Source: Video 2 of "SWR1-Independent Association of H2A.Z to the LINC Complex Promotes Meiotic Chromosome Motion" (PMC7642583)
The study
The authors examine where H2A.Z is found in meiotic prophase cells of Saccharomyces cerevisiae, and test its relationship to the LINC complex, which spans the nuclear envelope and links telomeres to the cytoskeleton.

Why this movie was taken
To follow chromosomes in live cells, 16 h after meiotic induction, at 30°C. Four nuclei side by side, left to right: wild type, ndj1Δ (lacks a protein that anchors telomeres to the nuclear envelope), htz1Δ (lacks H2A.Z) and swr1Δ (lacks the SWR1 complex, which puts H2A.Z into chromatin). Greyscale is Zip1-GFP, a synaptonemal complex protein marking synapsed chromosomes. The red line is the path of one manually tracked chromosome end per nucleus, drawn as time passes. Deconvolved images, 0.6 s apart for about 30 s; printed clock 00:00 to 00:29 (seconds). No scale bar in the frames.

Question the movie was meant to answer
How do chromosome ends move in meiotic prophase nuclei, and does this differ between the four strains?

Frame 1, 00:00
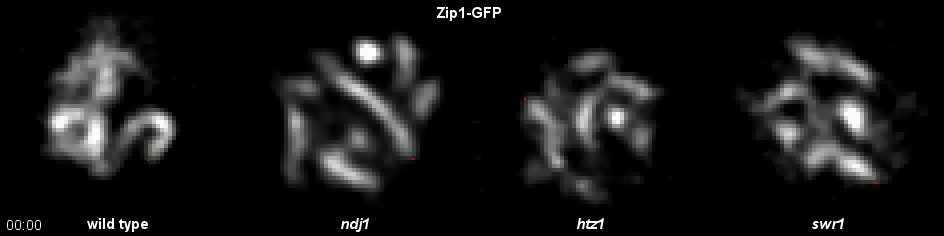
These are four yeast nuclei in meiotic prophase, each holding homologous chromosomes zipped together by the synaptonemal complex, whose central-region protein Zip1 carries the GFP. From other work, Ndj1 links telomeres to the SUN protein Mps3 in the inner nuclear membrane. Mps3 connects through the outer-membrane partners Mps2 and Csm4 to the myosin Myo2 and actin cables (PMC7781623), so cytoplasmic force drags chromosome ends along the envelope and the rest of each chromosome follows. ndj1Δ weakens that link and serves as the reduced-movement reference. htz1Δ and swr1Δ ask whether H2A.Z, or its loading into chromatin, is also needed for normal movement.

All four nuclei have already assembled Zip1 into rods, so extensive synapsis does not strictly require any of the deleted proteins. The wild-type nucleus is irregular: one synapsed chromosome arches out from the main mass and bends back into a hook, a shape that would fit pulling at its end, though one still frame cannot show force. The ndj1Δ chromosomes lie spread out, several of them long and fairly straight; htz1Δ and swr1Δ show shorter segments, in nuclei about as large as wild type. The compact bright bodies, clearest in ndj1Δ, could be Zip1 aggregates (polycomplexes) or chromosomes seen end-on. Tracking has only begun, so movement cannot yet be compared.

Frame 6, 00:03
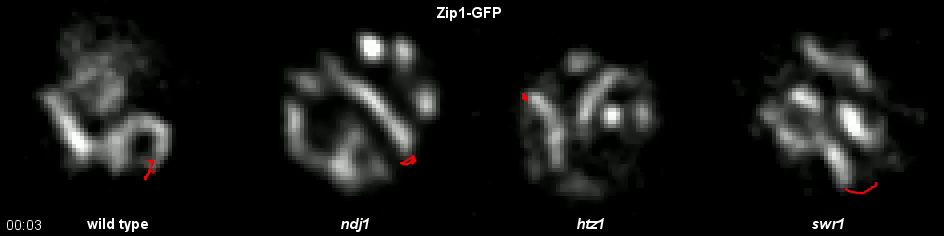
Synapsed chromosomes are being reshaped within seconds, most strongly in wild type. There, the ring-like group beside the hooked chromosome resolves into a straight, bright rod with one end reaching the nuclear edge. Pulling on that end through the envelope linkage would produce this straightening, although a chromosome tilting into the focal plane could add to it. The tracked wild-type end makes one quick outward step early on, then stays nearby while its chromosome remains arched, so movement seems to come in bursts.

In swr1Δ the tracked end travels farthest so far, sweeping a curved path along the nuclear edge as its rod swings round, as expected of a telomere sliding along the envelope. The ndj1Δ end only jitters in a small area and its long rod holds position, fitting weakened force transmission. The htz1Δ end barely shifts, yet an inner chromosome there changes from a short segment to a long arc, so that nucleus is not static. Three seconds and one end per nucleus cannot rank the strains.

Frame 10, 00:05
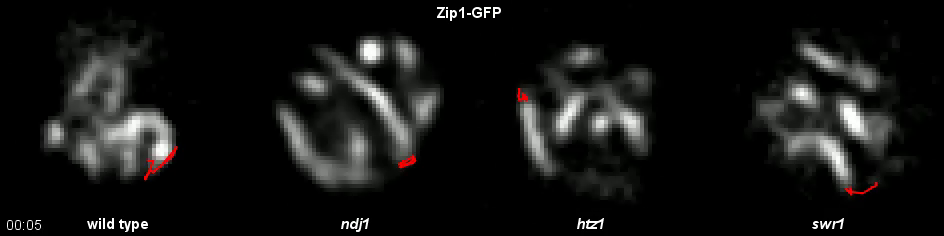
Chromosome ends are alternating between quick runs and pauses, and wild type and swr1Δ have swapped roles. The wild-type end, nearly still at first, makes most of a long run along the nuclear edge within one 0.6 s step, continues briefly, then slips partway back. That fits a telomere pulled by a moving actin cable and then released, with recoil of the bent chromosome a possible cause of the return. Its neighbour, the straight rod, swings and shrinks to a spot within about a second, too fast for likely synaptonemal complex disassembly; it probably tilted end-on or left focus.

The swr1Δ end now pauses where its earlier sweep finished, although its chromosome bends into a clearer arch. In htz1Δ the tracked end makes only a small outward step, but its chromosome straightens along the periphery while inner chromosomes rearrange. The ndj1Δ end still shuttles within a tiny area and its long rod stays put, consistent with weakened coupling.

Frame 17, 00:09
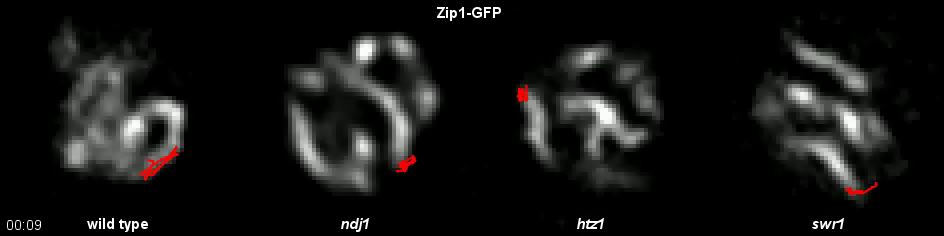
Chromosomes in the htz1Δ nucleus are reorganising fastest over this interval, even though its tracked end stays almost fixed until a small outward step at the close. A short inner rod swings from upright to nearly level within about two seconds, and its end meets a neighbouring bent chromosome, making a branched figure that persists. This is probably crossing or contact between separate synapsed pairs, since a projected image cannot show that they are joined. Chromosomes can therefore move quickly without H2A.Z, and one quiet end does not represent its nucleus.

The wild-type end shuttles back and forth along the same stretch of nuclear edge, while its chromosome curls from a hook into a nearly closed loop. Repeated reversals suggest changing pulls on an envelope-attached telomere, perhaps with elastic recoil.

In ndj1Δ the end remains confined, but its long rod gradually bows, so weakened coupling does not freeze chromosomes; drag from other sites or diffusion could bend it. The swr1Δ end rests only loosely: over about 00:06 to 00:07 it slips a short way back along its early sweep, its rod tilting with it, then returns to the far limit of that sweep.

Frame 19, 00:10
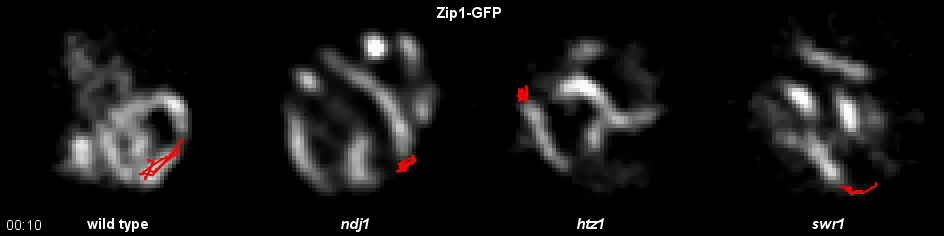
The htz1Δ chromosomes keep moving around a nearly fixed tracked end. The tracked chromosome pivots there while its far end swings inward, as if one telomere were held at the envelope and the rest were free or pulled elsewhere. In the branched figure, the arched chromosome unbends and its outer arm extends toward the nuclear edge within about a second. The stem stays beside it with a dimmer gap at the junction, supporting contact or overlap rather than a true branch. Outward pulling would explain the extension, but tilting into focus could contribute.

The wild-type end runs slightly beyond its earlier limit along the nuclear edge as its loop widens, and the spot beside it opens into curved strands, probably chromosomes turning into view.

In ndj1Δ, the end and long rod barely move, yet an inner spot lengthens into a rod, suggesting that at least this spot was a chromosome seen end-on rather than a polycomplex. The swr1Δ end takes a small step onward along the edge, and another rod rotates, so its pause was not complete immobility.

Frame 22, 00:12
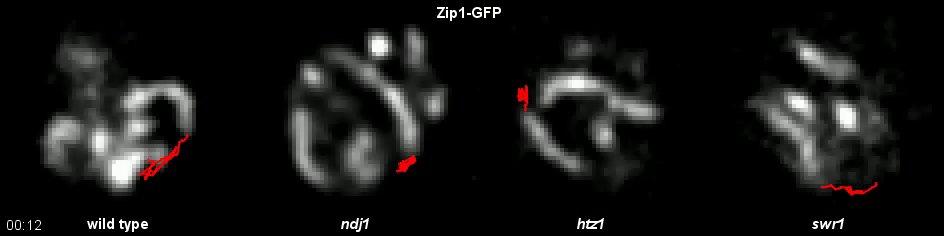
Synapsed chromosomes in swr1Δ are moving again: the tracked end glides onward along the nuclear edge in successive small steps, all in the direction of its first sweep. Its rod bends as the end advances, as expected if the telomere leads and the chromosome trails, so sustained movement can occur without SWR1.

In wild type, the end creeps slightly farther outward while the chromosomes behind it rearrange abruptly. Within about one 0.6 s step, the curved inner strands give way to compact bright bodies, probably chromosomes turning end-on or bunching, leaving an open arch. The earlier "nearly closed loop" therefore probably included a second, overlapping chromosome.

In htz1Δ, the end leaves its old territory for the first time, slipping along the edge over three successive steps, the last somewhat longer. No single step is unusual for this end; what is new is that they add up in one direction. The stem now sits apart from the arched chromosome, further evidence against a true branch.

The ndj1Δ end and long rod still hold position, while an inner rod curls.

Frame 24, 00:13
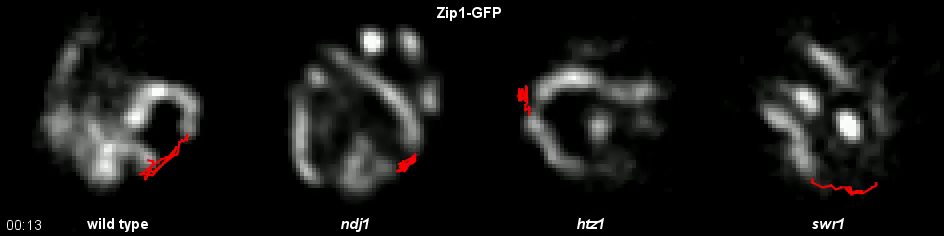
Chromosomes in the wild-type nucleus keep rearranging while the tracked end rests, its path barely lengthening over about 1.2 s. The compact bodies that formed earlier open out again: the lowest one stretches into a short rod, with an arm reaching toward the tracked region, and a diffuse patch at the opposite edge sharpens into a thin rod. Such quick reversal supports chromosomes turning end-on or bunching rather than Zip1 aggregating. One telomere can therefore pause while others are probably pulled.

The swr1Δ end takes one more step in the same direction within a single 0.6 s step, then nearly stops, its rod shifting with it. In htz1Δ the end creeps farther along the edge as its chromosome bends more sharply, while the arched neighbour's outer arm swings up to nearly level; attached ends there can still slide.

The ndj1Δ end stays confined. A short peripheral rod beside the bright round body shortens and brightens without becoming a spot, probably by tilting, so weakened coupling still permits local rotation.

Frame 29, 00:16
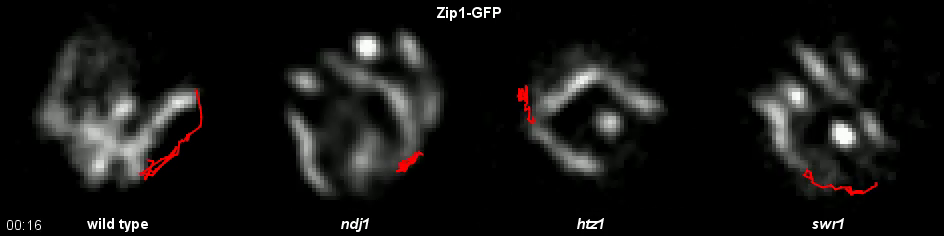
The wild-type tracked telomere leaves its pause and advances along the nuclear edge in successive steps, the last clearly the largest, while its chromosome unfolds from a hook into a nearly straight rod. An envelope-attached end dragged by a cytoplasmic pull would do this: as the end draws level with the former bend, the fold pulls out. Rotation in depth could add to the straightening. A compact body also separates from the strands beside the rod, probably another chromosome seen end-on.

In htz1Δ, the end creeps a little farther, then nearly stops, while the neighbouring arch sharpens into an angle and its outer arm swings back inward, so motion without H2A.Z also reverses.

The swr1Δ end only jitters after a small shift, but a second rod appears beside the upper one.

The ndj1Δ end extends its small territory slightly. Its long rod now curves distinctly and an upper spot elongates, so residual motion reshapes even this quieter nucleus.

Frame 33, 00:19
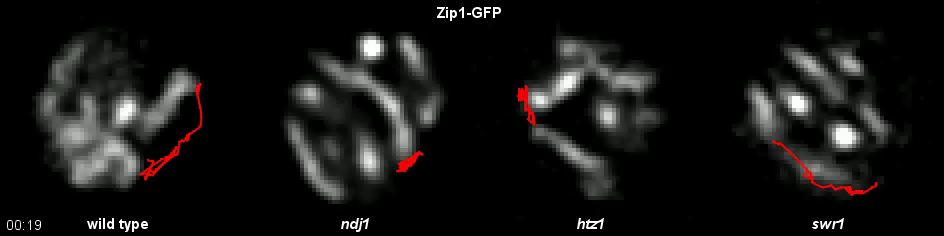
The swr1Δ tracked telomere breaks its pause with two quick steps of 0.6 s each, its longest straight run yet, then slows again. It keeps its overall direction along the nuclear edge, moving toward the far part of its own chromosome, whose arc shortens to a stubby rod. Folding or tilting could explain this; Zip1 loss is unlikely so quickly. Another strand sharpens along the edge it vacated, so burst-like telomere movement clearly occurs without SWR1.

The wild-type end rests after a small shift, but its rod shortens and a gap opens between it and a newly resolved inner arch. Part of the straightening described earlier may therefore have been overlap between separate chromosomes.

In htz1Δ, the end barely moves while its chromosome straightens. In the last step, the neighbouring arch resolves into shorter segments beneath a strand entering from above, probably through crossing or tilting.

The ndj1Δ end and long rod largely hold position; an inner diffuse body gradually sharpens, probably by shifting into focus.

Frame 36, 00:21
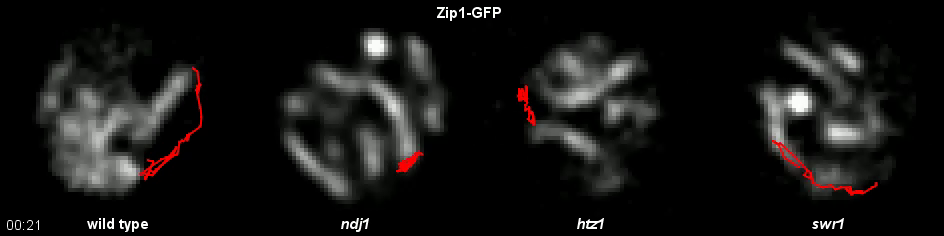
The swr1Δ telomere now reverses: after a brief rest it retraces much of its last run along the nuclear edge in two successive 0.6 s steps, its fastest and longest backtrack so far. Its stubby rod lengthens and curves toward the receding end, supporting the earlier view that it had folded or tilted rather than lost Zip1. A change in pull or elastic recoil could drive this, as suggested for wild type. An inner bright body there stretches into a level rod, so it was probably a chromosome seen nearly end-on.

In htz1Δ the tracked end stays put while its chromosome kinks near that end. The neighbouring segments merge into one strand, which sags into a curve with an upturned arm, then broadens and dims, probably by leaving focus.

The wild-type end makes one quick 0.6 s step farther along the edge, then slows almost to rest. Its rod lengthens again as it does so, while the inner arch dissolves into overlapping strands.

The ndj1Δ end remains confined; a lower peripheral rod straightens, a small change beside the others.

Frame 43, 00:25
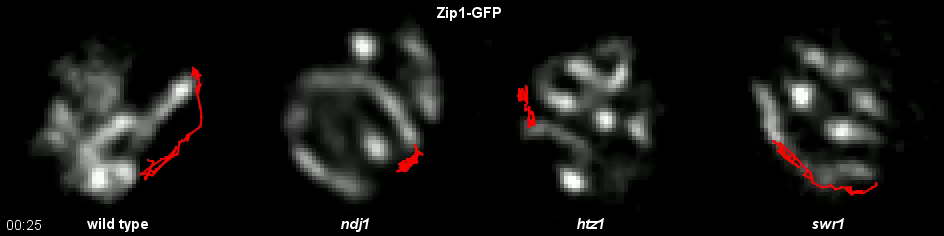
Chromosomes in htz1Δ are reorienting around a tracked end that again barely moves. Over about two seconds an inner chromosome shrinks from a level rod to a bright spot, and a second spot brightens at the far end of the tracked chromosome as its arm dims. Light concentrating as rods shorten fits chromosomes turning end-on, not Zip1 aggregating. By contrast, the brightest round body in ndj1Δ has stayed compact since the start, making it a better polycomplex candidate. The similar body in swr1Δ is round now but was elongated before about 00:14, so it is more likely another chromosome seen end-on.

The swr1Δ end shuttles over the stretch it just retraced, thickening the path, while its rod straightens along the edge; its backtrack was therefore probably part of an oscillation. Other rods there shorten to spots.

The wild-type end only jitters at the nuclear edge, yet inner strands behind it sharpen into a bent chromosome.

In ndj1Δ the end takes one short step just outside its earlier territory and stays close by, while the long rod loses its kink and rounds into a broad arc following the nuclear edge, its clearest reshaping so far. Slow residual forces or diffusion could do this despite weakened coupling.

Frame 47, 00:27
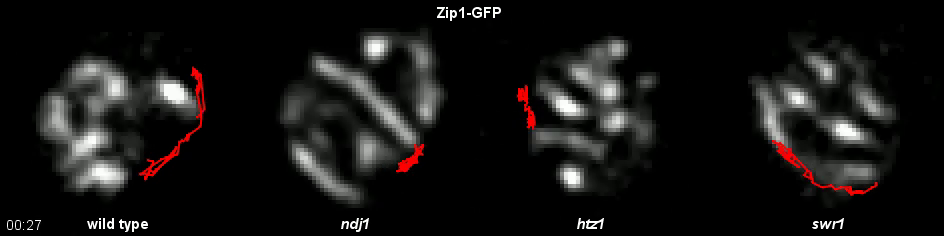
The wild-type telomere holds position for over a second, then runs back along the nuclear edge it had climbed, mostly in one 0.6 s step followed by a smaller one. Just before the run, its rod lines up with an inner strand into one long diagonal. As the end drops back, the rod shortens to a bright body, a gap opens, and the remaining chromosomes settle into a rounder group. Release of tension with elastic recoil would fit, as would a reversed pull; tilting probably adds to the shortening.

In ndj1Δ the long rod straightens around its confined end within about two seconds, its fastest reshaping yet, leaving a faint strand at the opposite edge. The broad arc described earlier was therefore probably partly a second chromosome.

The swr1Δ end rests, but its bright round body elongates obliquely, so it was more likely an end-on chromosome than a polycomplex; the ndj1Δ body stays round. In htz1Δ the end barely moves while the upper loop resolves into short rods.

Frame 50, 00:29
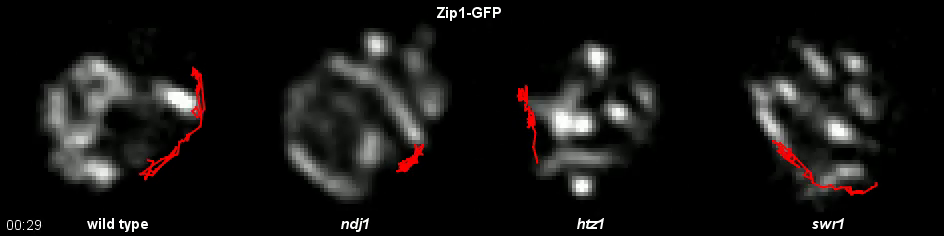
The htz1Δ telomere, quiet for most of the movie, now makes its longest run. It slides along the nuclear edge in three successive 0.6 s steps, the first small and the next two larger, all in the same direction. Its dim rod levels as it is carried along, then its leading end bends toward the direction of travel, as expected if the telomere is pulled and the chromosome trails. The earlier "nearly fixed" end was therefore resting, not immobilised. Behind it, a second bright body appears beside the inner rod, probably a chromosome turning end-on.

The wild-type end dips slightly inward and returns to the edge, while its compact body lengthens back into a rod, supporting tilting. The swr1Δ end rests, and the ndj1Δ end remains confined as its long rod bows modestly.

Over the whole movie, wild-type, swr1Δ and, late on, htz1Δ ends make directed runs, whereas the ndj1Δ end does not. Neither H2A.Z nor SWR1 thus appears essential for telomere-led movement, but one end per nucleus cannot exclude differences in speed or frequency.

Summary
In meiotic prophase, telomeres on the nuclear envelope are, from other work, coupled through Ndj1, Mps3, Mps2 and Csm4 to Myo2 and cytoplasmic actin (PMC7781623), so pulled ends lead and synapsed chromosomes follow. All four nuclei already carry Zip1-lined chromosomes at 00:00. The wild-type end shuttles along the nuclear edge by 00:09, climbs it around 00:16 as its hooked chromosome unfolds, and runs partway back near 00:27, mostly in one 0.6 s step spanning about a quarter of the nuclear width or more, the longest step of any tracked end. The swr1Δ end sweeps early, rests with one small slip back, advances from about 00:11 to 00:19, backtracks by 00:21 and then shuttles. The htz1Δ end stays nearly still for long periods while other chromosomes rearrange, slips along the edge from about 00:12 to 00:16, and makes its longest run at 00:29. The ndj1Δ end jitters in one small territory throughout, although its chromosomes slowly bend and rotate. Runs, rests and reversals suggest intermittent pulling, probably with elastic recoil; force itself was not measured. Rods that shorten to spots and lengthen again probably tilt rather than lose Zip1.

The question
The movie answers partly. Ends move in short runs along the nuclear edge, separated by pauses and reversals. By 00:29 the wild-type and swr1Δ tracks span about three times the ndj1Δ territory. The htz1Δ track spans little more than ndj1Δ until 00:27, then reaches about twice it in the final run. The ndj1Δ track stays a small cluster, consistent with weakened telomere attachment, and some of its jitter probably reflects the whole nucleus shifting. SWR1 and H2A.Z therefore seem dispensable for directed end movement. The shorter htz1Δ path fits reduced, not abolished, motion: other work cites reduced prophase chromosome movement in htz1Δ (PMC9339299). One manually tracked end per nucleus over 30 s, in projection or a limited depth, cannot establish a strain difference.

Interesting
1. Wild-type and swr1Δ ends retrace stretches of the edge (wild type by 00:09 and at 00:27, swr1Δ at 00:21). They may follow a persistent actin cable or recoil elastically; telomere recoil with the nucleus returning to a round shape is described elsewhere (PMC8656277). The retracing is clear; its cause is uncertain. Imaging cables, envelope and telomeres together, then adding latrunculin, would test this.

2. In htz1Δ, inner chromosomes reorganise by 00:09 and 00:13 while the tracked end moves little, and the Zip1 pattern of this nucleus changes most from frame to frame. The quiet tracked end may therefore under-represent the nucleus. Telomeres may be pulled independently, with neighbours transmitting movement, but tilting also changes the pattern. Fast three-dimensional tracking of all ends would separate these.

3. A compact, bright Zip1 body persists near the ndj1Δ nuclear edge from 00:00 to 00:29, whereas a similar swr1Δ body is elongated before about 00:14 and again after 00:27. The ndj1Δ body could be a polycomplex; large Zip1-GFP aggregates were reported in about 20% of nuclei in work on ndj1Δ and csm4Δ mutants (PMC2533701). An end-on chromosome remains possible. Confidence is low to moderate; co-imaging Rec8 or DNA would decide.

